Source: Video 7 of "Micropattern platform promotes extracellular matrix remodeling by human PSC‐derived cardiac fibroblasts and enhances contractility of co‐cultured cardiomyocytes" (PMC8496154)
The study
The authors grow human iPSC-derived cardiomyocytes (line DF19-9-11T), alone or with iPSC-derived cardiac fibroblasts, on soft (10 kPa) PDMS printed with extracellular matrix in a 15° chevron pattern of 30 µm lanes and bridges. They examine matrix, cell alignment, calcium transients and contraction.

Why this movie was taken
It illustrates the mechanical analysis. Bright-field video of spontaneously contracting cells (10x field, 37 °C, recorded at 18.9 frames per second) was processed by digital image correlation, with the relaxed state as reference. This is a computed map, not a fluorescence image. Colour shows the second principal strain (contractile strain) at each position; the colour bar runs from -15 (cyan) through 0 (black) to 15 (yellow), units not printed but probably percent. White areas are masked out as not occupied by cells. Axes are in µm. No clock is printed, and the playback timing is not stated. Which culture condition and day are shown is not stated.

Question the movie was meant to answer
How is contractile strain distributed across the cell-covered pattern, and how does it change over time during spontaneous beating?

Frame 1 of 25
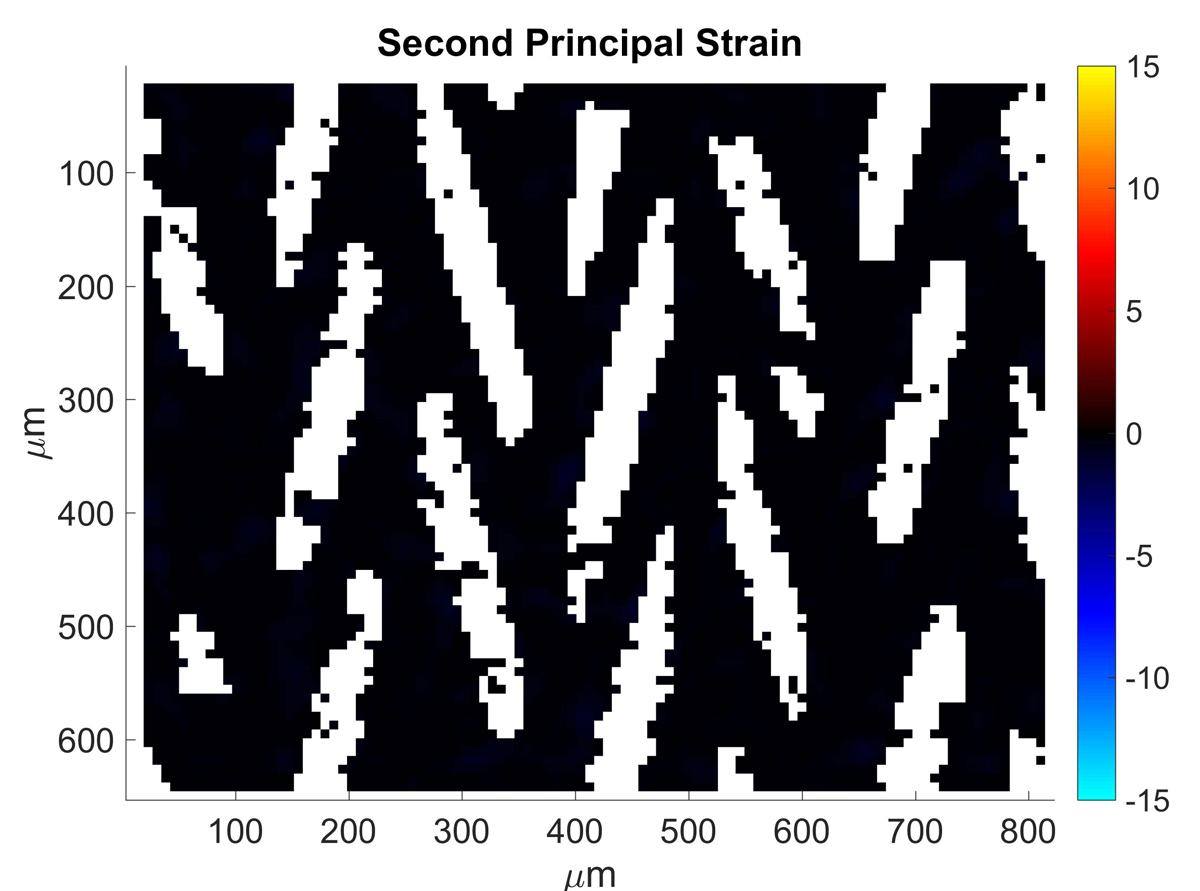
The cells are between beats: human iPSC-derived cardiomyocytes, possibly with cardiac fibroblasts, lie relaxed across a soft matrix-printed chevron. Strain is close to zero over nearly all the occupied area, with only faint negative patches at the level expected from correlation noise. Because the relaxed state is the reference, zero here means no shortening relative to rest; it does not mean the cells carry no resting tension.

The cells form a connected network, with lanes alternating in tilt and joined by bridges around elongated cell-free gaps. The gap outlines are only approximate, drawn on a grid of about 8 µm; in the bright-field recording of this beat (Video S06) the true gaps are smooth ovals that lie roughly 20 µm off the masked ones. Some area mapped beside a gap may therefore be bare substrate.

In such cultures, a spontaneously firing cell depolarises its neighbours through gap junctions. Calcium enters, triggers further release from the sarcoplasmic reticulum and lets myosin pull on actin; removing the calcium then restores relaxation. The 10 kPa PDMS, in the stiffness range of heart muscle, lets this force deform cells and substrate together.

The map will show local shortening as negative second principal strain, and so whether the lanes shorten together and evenly. It reports deformation, not calcium or force directly, and it cannot show stretch, which belongs mainly to the first principal strain.

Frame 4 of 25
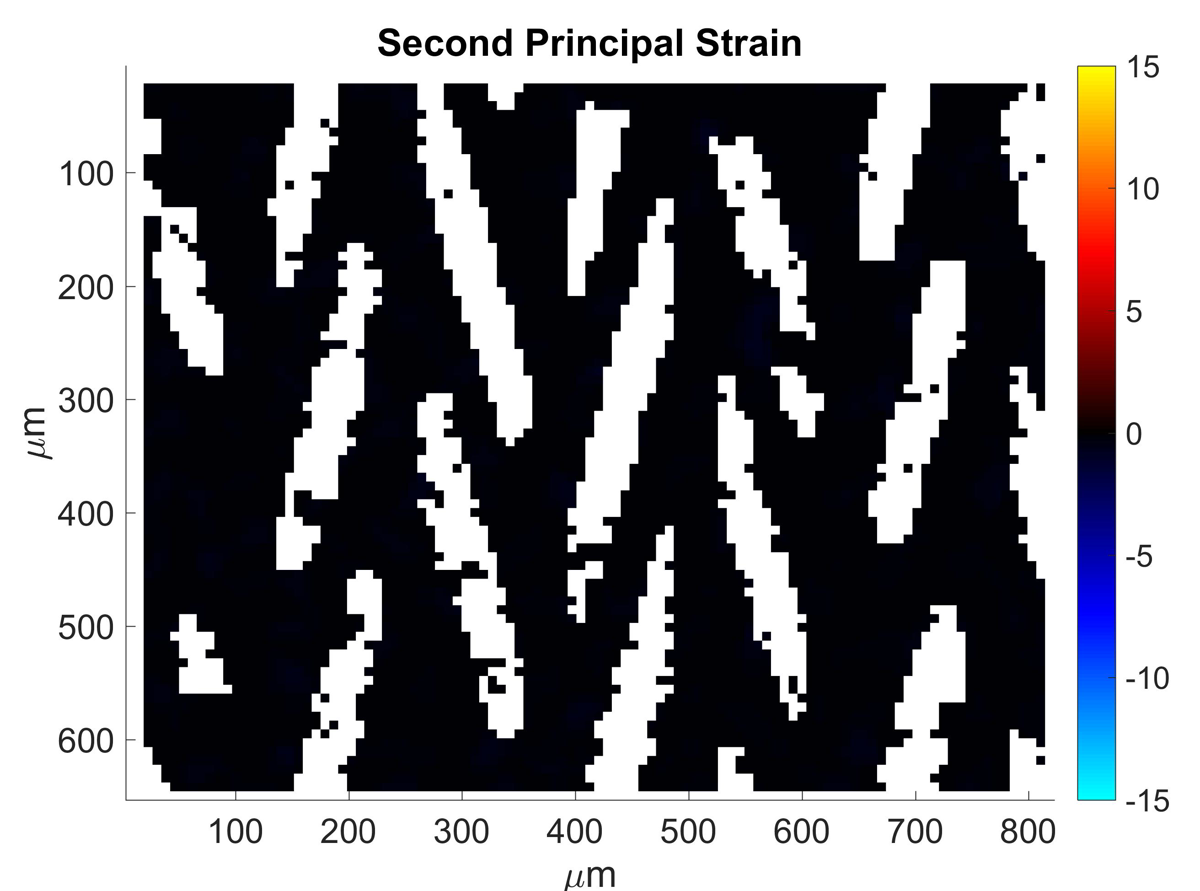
The cardiomyocytes remain in the resting phase between beats: strain stays near zero across the connected lanes and bridges, and the faint negative patches mostly shift from frame to frame, as correlation noise would. Myosin is therefore producing no detectable shortening beyond the relaxed reference, probably because cytosolic calcium is still low while pacemaking cells drift toward threshold.

One weak patch, beside the broken gap right of centre, persists over the last two frames. It is only about as strong as the earlier noise, so it cannot yet be called the start of a contraction; it will matter only if shortening grows there first.

The steady quiet also argues against continuous, out-of-phase twitching of separate lanes, which would leave some region strained at most moments. It does not yet show that the lanes are electrically coupled, since uncoupled cells can rest at the same time.

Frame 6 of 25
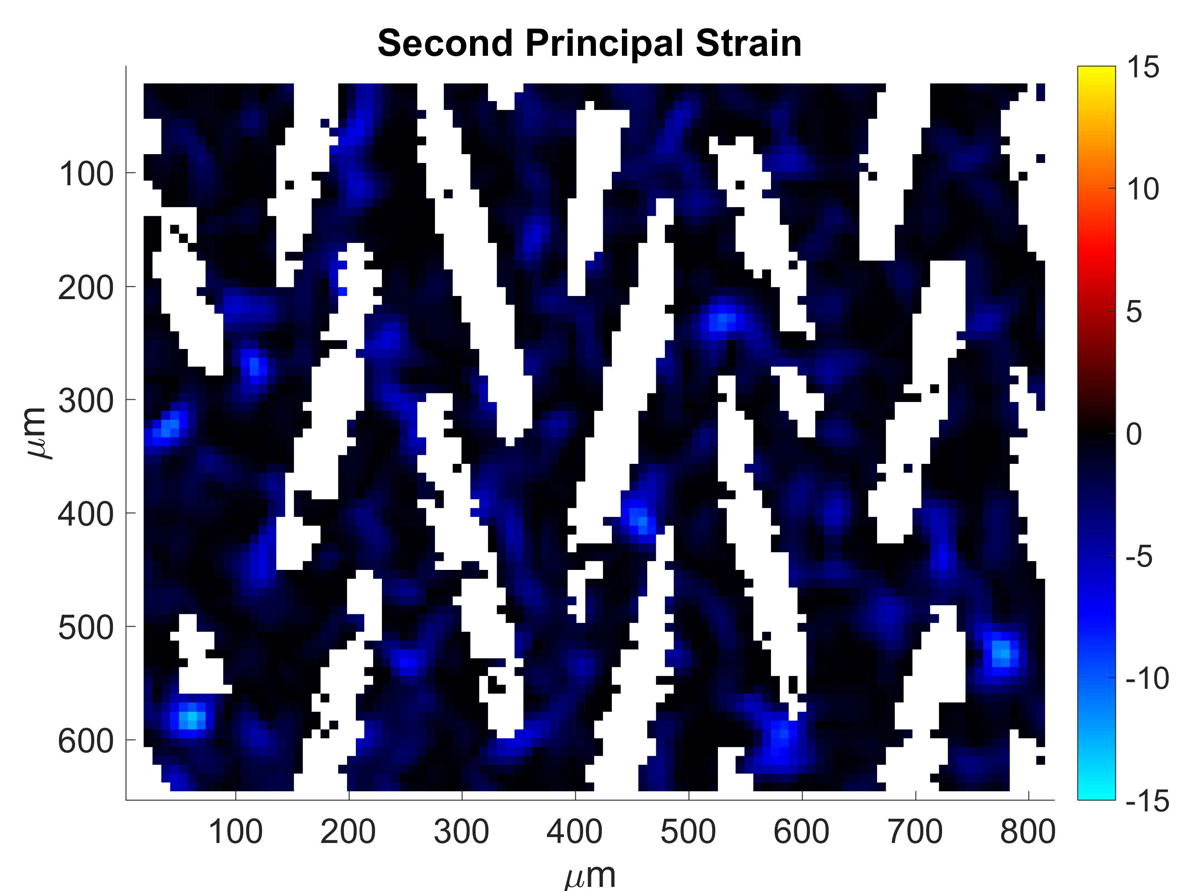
The cardiomyocytes have begun a beat: faint shortening appears at scattered sites one frame after rest, then strengthens at many of the same sites in the next, reaching roughly -10 or beyond at the strongest. Persistence and growth distinguish this from correlation noise. Probably an action potential has raised cytosolic calcium, letting myosin pull faster than the cells relax.

Distant lanes start within the same frame interval, with no resolved wavefront. Gap-junction conduction could cross this field faster than the camera samples, so this favours electrical coupling but reveals no pacemaker site. The earlier weak patch beside the broken gap did not lead.

Shortening is concentrated in small foci scattered through the network, while nearby cells show almost none. Those foci may hold stronger or better-aligned myofibrils, or tissue drawn together by neighbours. They are only a few tens of micrometres wide, close to the 31 µm correlation window used in a related analysis of this platform (PMC9127198), so their fine shape should not be read as single cells. Quiet areas may be weak, non-contractile or stretched.

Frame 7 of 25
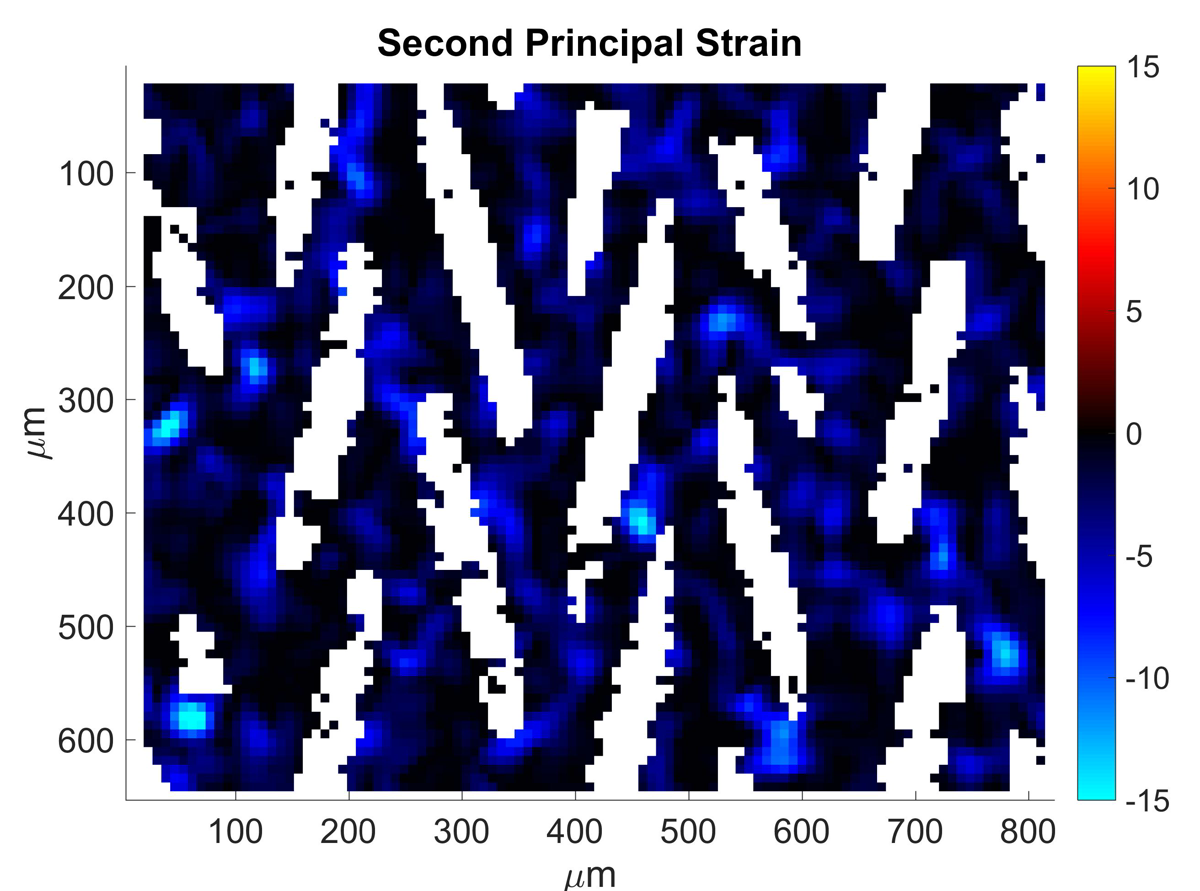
The cardiomyocytes are still in the shortening phase of the beat: strain deepens at nearly all the foci already active, and several now approach -15, the end of the scale, so their true peak could be larger. Calcium is probably still holding thin filaments open, letting more myosin heads attach and sarcomeres shorten further against the soft substrate.

The foci stay in place as they grow, and weaker bands along lane edges and near junctions strengthen with them. This looks like one shared contraction scaled by fixed local differences, rather than a wave recruiting new regions in turn, although a fast wave could still have passed unresolved.

Large areas between foci remain near zero, meaning little shortening in any direction. Those cells may be weak or non-contractile, but they could also be pulling almost isometrically, held at length by adhesions and by stronger neighbours. Strain alone cannot separate these possibilities.

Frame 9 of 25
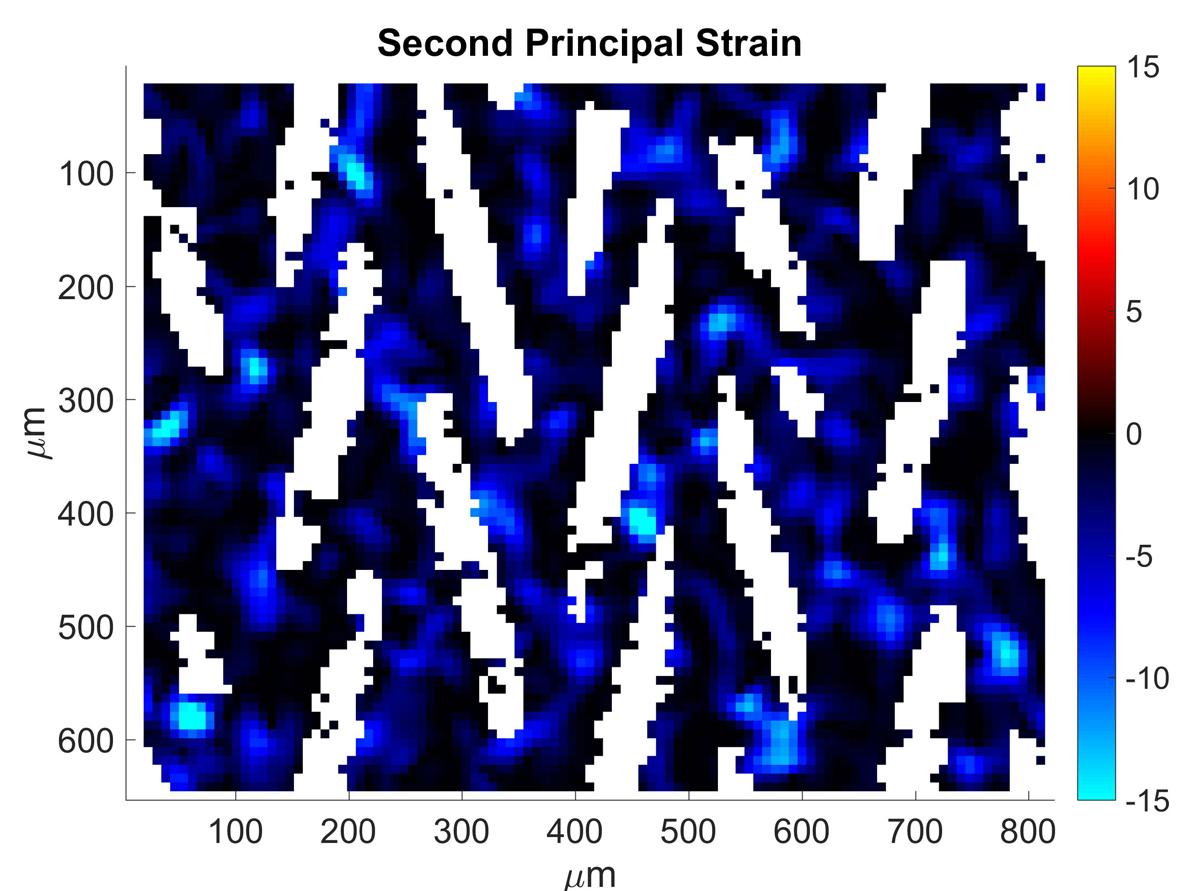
The cardiomyocytes are still shortening but probably nearing the peak of the beat, and nearly all strained sites deepen. Three of the strongest foci, at the left edge, the lower left and the central junction, are at the scale limit, so their apparent steadiness says nothing about whether they have stopped; in the bright-field recording of this beat (Video S06) the two left ones keep shortening slightly. One weaker patch beside the upper-left gap does ease. The largest gains are at a lane near the upper left, the central junction, a small site beside a gap tip that was weak before, and a site at the upper right.

My earlier idea of one contraction scaled by fixed local differences was therefore too simple, since sites also differ in timing. Slower or more heavily loaded cells may be catching up, while the easing patch may be yielding to stronger neighbours. Delayed calcium release could also make some sites late. The late sites are scattered, with no steady advance that would mark an electrical wave.

If each map is one camera frame, shortening has lasted roughly 0.2 s, plausible for iPSC-derived cardiomyocytes. No general relaxation has begun.

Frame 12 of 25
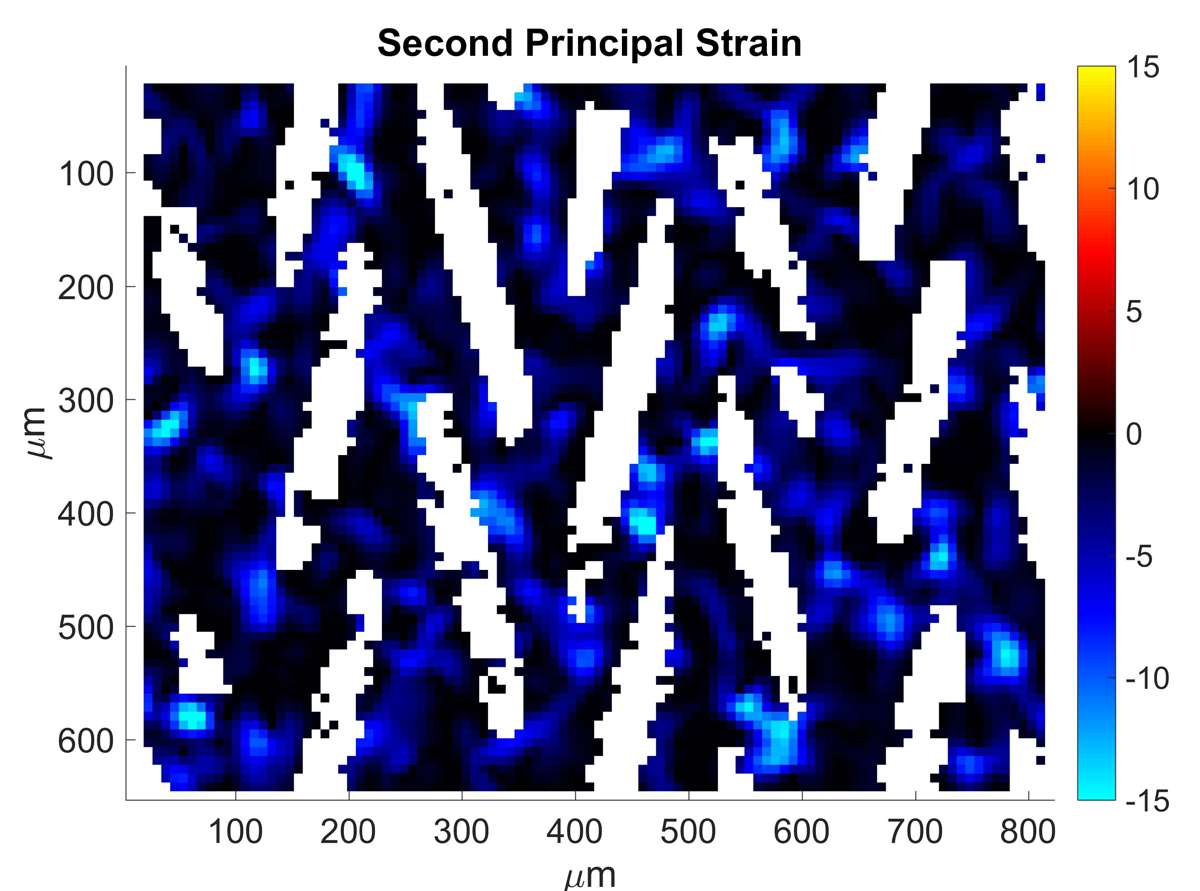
The cardiomyocytes reach peak shortening and then hold a plateau: average strain over the field deepens slightly to a maximum at frame 11 and is almost unchanged at frame 12, while the weakly strained areas stay weak. Myosin force is probably balanced by the elastic load of the substrate and neighbouring tissue, so crossbridges can keep cycling without further net shortening. Calcium may already be falling, because in cardiac muscle the calcium transient usually peaks before shortening does; this map cannot tell.

The balance is not static everywhere. A site at the upper right gains most, from roughly -8 to -12, and the small late site beside a gap tip and a patch just above the central junction also deepen. Meanwhile one lower-left focus and part of a lane at the right ease slightly. This could be local redistribution, with slower cells shortening as others yield. A new weak site appears at the edge of the small lower-left gap, where tracking is less certain.

If each map is one camera frame, the beat has lasted about 0.4 s. Coordinated relaxation has not begun.

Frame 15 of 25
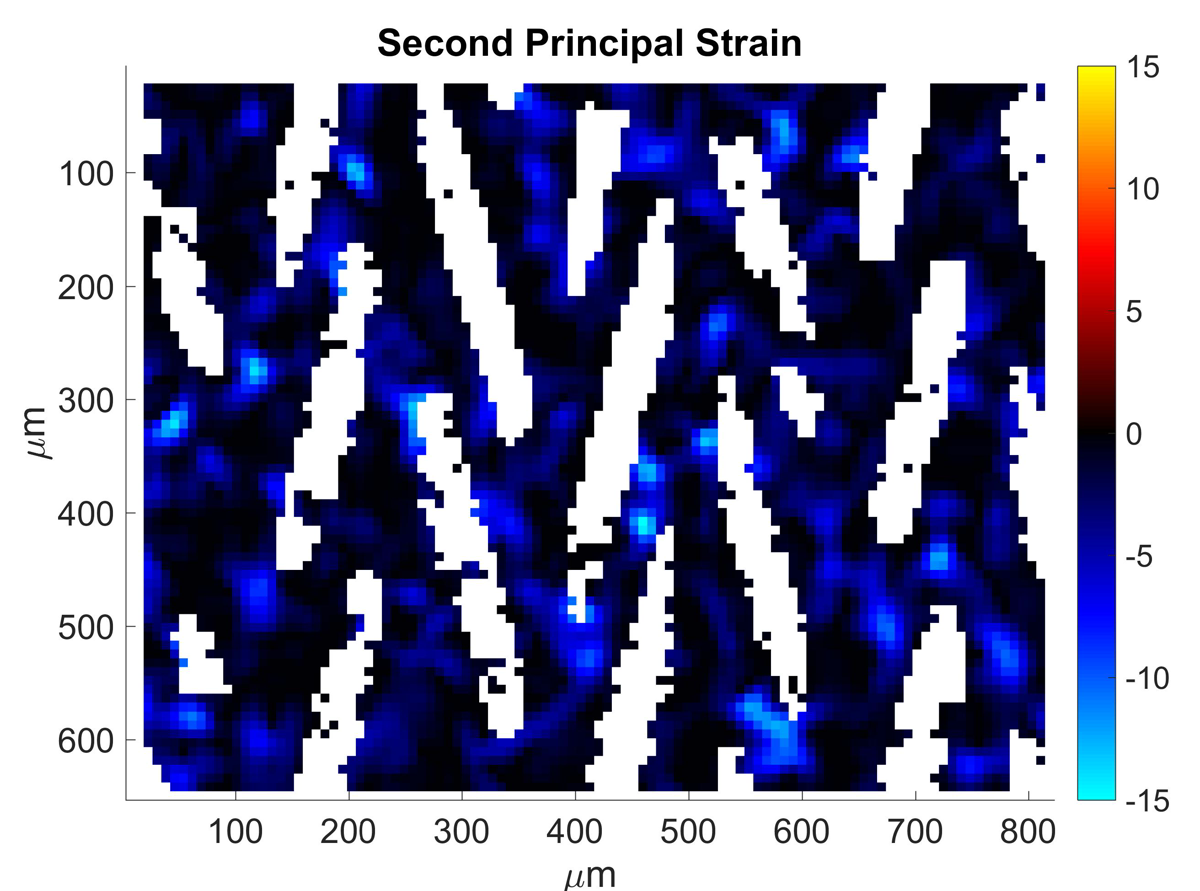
The cardiomyocytes have begun to relax. Most foci hold for about one frame, and then strain weakens at many of them over the next two, including both lower corners, the upper-left lane and the junction between the central gaps. Probably SERCA and the sodium-calcium exchanger have lowered cytosolic calcium enough that crossbridges detach faster than they form, while the stretched substrate and elastic proteins such as titin pull the cells back toward rest length.

The decline is gradual, and the foci fade in place, so no relaxation wave is resolved. It is also uneven: the late site beside the gap tip peaks one frame into this interval before easing, while a focus at the tip of a left-central gap stays strong. A site at the edge of the small lower-left gap even keeps deepening, from about -5 to -10. Such sites may clear calcium more slowly, carry less load pulling them back, or be drawn in by movement of the tissue around them.

Shortening built up within a few frames, whereas its loss is still partial. If this pace continues, relaxation will be slower than contraction.

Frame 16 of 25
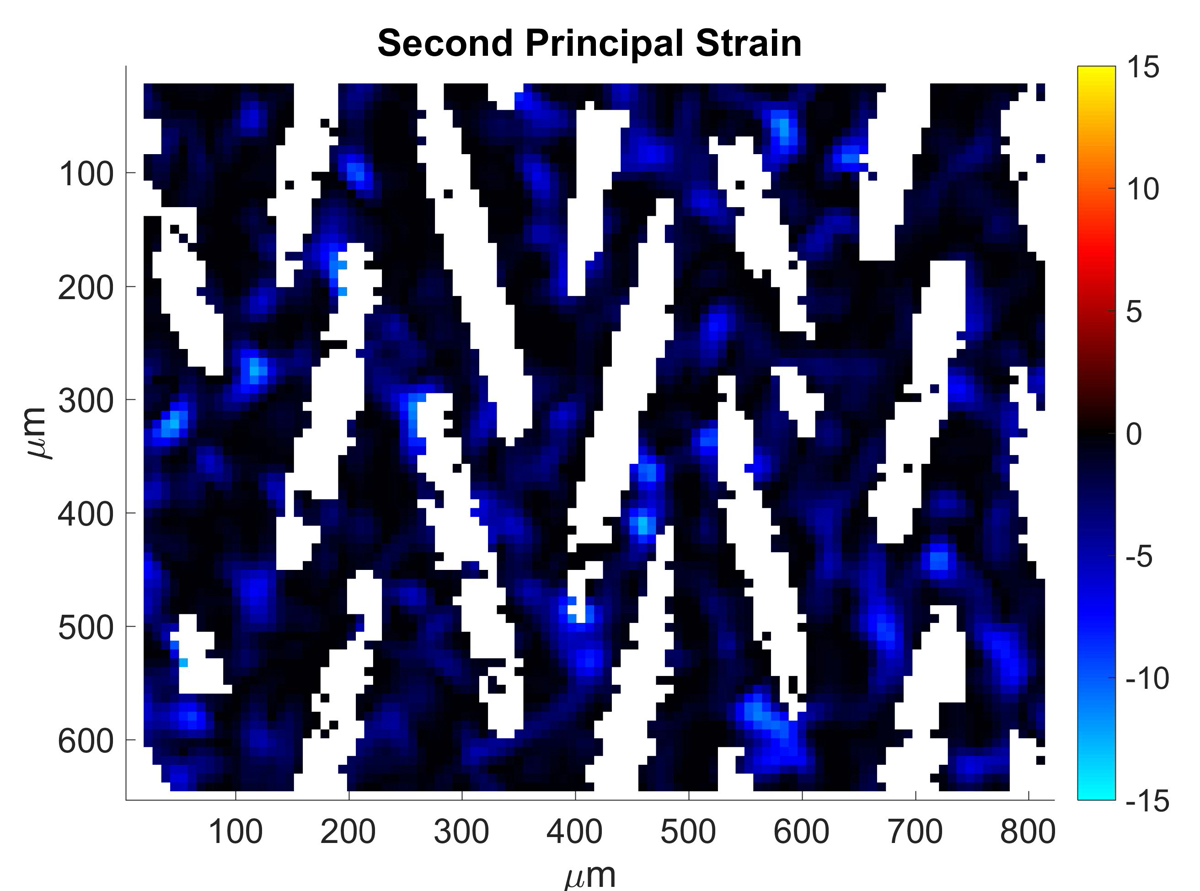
The cardiomyocytes are relaxing together: within a single frame, shortening eases at most foci and also in the weak bands between them, including the bridge beside the small right-central gap. Such a widespread release suggests that calcium is falling throughout the network, so active crossbridges are being lost while the deformed substrate and stretched elastic elements restore cell length.

Local differences persist. The late site beside the gap tip and the upper-left lane lose strain clearly, whereas the focus at the left-central gap tip and the lower of the paired foci at the central junction remain among the strongest. They may clear calcium more slowly, but deeper peak shortening or weaker elastic recoil would also leave more strain at this moment.

Two small sites at gap edges gain shortening while the rest let go: one beside the small lower-left gap and one at the upper tip of the gap below the upper-left lane, both now beyond -11. Late-active cells there could be drawing in relaxing neighbours, or the edge tissue may be passively compressed as the network recoils. Tracking is least reliable at edges, so this is tentative. Recovery elsewhere remains incomplete, and no relaxation front is resolved.

